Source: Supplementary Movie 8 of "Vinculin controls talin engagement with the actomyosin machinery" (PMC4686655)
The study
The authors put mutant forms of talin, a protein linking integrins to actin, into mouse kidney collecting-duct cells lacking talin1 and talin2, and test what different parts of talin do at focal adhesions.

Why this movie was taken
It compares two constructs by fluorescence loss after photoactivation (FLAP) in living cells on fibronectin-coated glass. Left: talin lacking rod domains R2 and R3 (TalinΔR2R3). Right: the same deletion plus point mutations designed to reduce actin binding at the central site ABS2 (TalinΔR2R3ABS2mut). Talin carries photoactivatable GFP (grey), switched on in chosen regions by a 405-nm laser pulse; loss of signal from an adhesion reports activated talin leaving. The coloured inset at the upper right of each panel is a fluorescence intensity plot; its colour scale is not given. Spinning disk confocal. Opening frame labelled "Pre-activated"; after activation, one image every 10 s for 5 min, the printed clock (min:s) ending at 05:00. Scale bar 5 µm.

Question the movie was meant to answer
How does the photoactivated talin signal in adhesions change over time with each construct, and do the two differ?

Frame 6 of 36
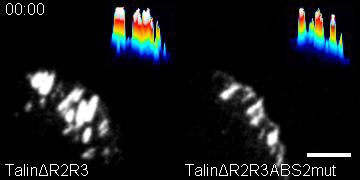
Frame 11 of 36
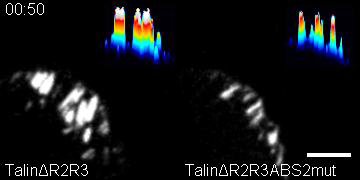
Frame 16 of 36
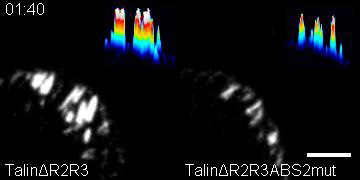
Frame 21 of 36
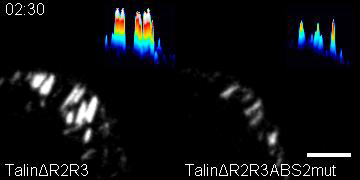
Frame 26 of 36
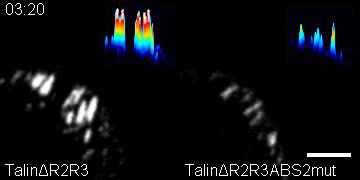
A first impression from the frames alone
Plaques left dark by the pulse fill with activated talin while lit neighbours drain. Seen: this strip is almost dark at 00:00, shows faint plaques within 10–50 s, brightens to about 03:10, and is still lit at 05:00. Lit bars fall over the same time. The nearest plaques lie roughly 2–4 µm from the lit cluster by the scale bar. Inference: activated talin is released, travels, and is captured by unlit adhesions. The slow rise over minutes suggests continued supply from unbinding rather than only the initial free haze. If so, loss of signal measures net exit, and recapture makes talin look longer-lived. New growth of these adhesions, or weak stray 405-nm activation followed by a focus change, could also contribute.

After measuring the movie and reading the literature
Unlit adhesions pick up talin from lit neighbours
In both filmed cells carrying talin without its R2R3 part, edge spots that were dark when talin was switched on nearby lit up within a minute or so while the switched-on adhesions faded, most likely because loose talin is bound again a few micrometres away.

Untested first: no adhesion marker is shown in this movie and the pixel data are clipped, so new adhesion growth and the share of later release cannot be settled.

Talin joins integrins to actin and is exchanged between adhesions and the cell interior. Here talin is switched on in a patch of the cell edge and fading is read as talin leaving. The first reader noticed that spots beside the patch, dark at the start, light up later. They do. In the TalinΔR2R3 cell one whole plaque lies 1.4 µm from the nearest lit pixel and another, cut by the panel border, 3.0 µm away. Both are near zero at 00:00. The nearer reaches 20 grey levels by 50 s, the farther only after about two minutes. Lit spots in the same area only fall, and the plaque stays in place. Stray light, refocusing and drift do not predict this.

I then applied one detector to every panel. Strong filling next to the lit area occurs in 4 of 11 TKO panels: both ΔR2R3 cells, and 2 of 9 others. It is missing in all three cells with full-length talin alone. That limits the claim: filling is seen in some cells, not as a rule, and the panels are not matched, so I draw no conclusion about the constructs. Movie 4 is too noisy to judge. In Movie 2, adhesions far from the patch stay flat, while a nearer lobe rises by about one grey level, too little to interpret.

In the second ΔR2R3 cell, plaques between two lit patches brighten three- to four-fold within about a minute, and the interior brightens too. Activated talin therefore spreads, and the simplest inference is that some is bound at unlit sites. Growth may add such sites, but cannot by itself make lit talin.

Whether it is mainly talin left free by the pulse or talin released later is uncertain. The visible haze falls to about a third to a half in 40 s. A pulse lasting 30 s fits both plaques poorly; one lasting 60 s fits the nearer plaque fully but not the farther. Continued release is favoured, modestly. That recapture lengthens measured lifetimes was not tested.

The paper reports only loss within adhesion masks; its Discussion, Figs 3 and 5 and Supplementary Fig. 3 do not mention unlit neighbours. The nearest paper opened describes local exchanging pools around adhesions for paxillin and vinculin, and talin is known to enter from the cytosol. This is an expected result: a visible receiving side of ordinary turnover, and a modest technical caution.

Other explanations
1. Growth of new or enlarging edge adhesions (about 0.35 as a contributor). P1 lit area doubles. Needs a constant marker; none shown here. Growth would still need activated talin to arrive, so it changes the receiving site, not the travel.
2. Only the free haze made by the pulse (about 0.3). Fits P1 if free talin lasts about 60 s; poorer for P0 at every lifetime tried.
3. Stray 405-nm light plus refocusing (0.05). Stray light predicts a maximum at 00:00; P1 and P0 are near zero, and lit neighbours only fall. Signal under the black level cannot be seen.
4. Slow activation by the 488-nm imaging light (0.04). Predicts a steady rise in all adhesions; Movie 2 zyxin-positive adhesions far from the box go 3.41 at 0 s, 3.28 at 2–3 min, 2.26 at 4–5 min. Against this control: the nearer lobe rises slightly, 3.38 to 4.61 then 4.02, about 1 grey level with possible red bleed-through. One cell, another construct.
5. Drift or sliding of lit material (0.02). P1 stays in place within about 1 px.

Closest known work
Nearest: PMC2627934 (passages opened): paxillin and vinculin exchange with a local near-membrane pool that grades away from adhesions. Same: local mobile pool feeding adhesions. Differs: FRAP, not talin, no arrival in unlit neighbours in the passages read.
PMC8149821 (passages opened): states talin enters adhesions directly from the cytosol. Same: capture route. Differs: single molecules.
PMC8007706 (passages opened): PA-GFP talin, integrin and paxillin activated in adhesions, loss measured. Same method; no unlit neighbours in the passages read.
PMC12088951 (passages opened): entry and exit rates from this group's FLAP curves. Same: entry in the model. Differs: curves only.
PMC6639384 (search words only): nothing relevant found.
Left as new: only the direct view of activated ΔR2R3 talin appearing at unlit edge sites. My search was small; this is expected from known exchange.

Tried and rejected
Drift and sliding: small. Imaging-light activation: far adhesions flat, nearer lobe ambiguous. Marker test in Movie 2: changes of about 1 grey level, no use for or against capture. Uniform detector: Movie 4 gave 21 filling blobs in TalinFL and 12 in A50I, mostly far from lit areas and within a noisy background, so that movie was set aside rather than counted; the same detector may also produce chance small blobs elsewhere, so the 7 of 11 figure is weaker than 4 of 11. One Movie 5 blob (2,302 px) is mostly cytoplasm; the Movie 9 VinT12 blob was already faint at 00:00 (9.4). In this movie's ABS2mut panel small blobs 16–36 px away rise from 0–2 to 11–16 then mostly fade; not used for a construct comparison.

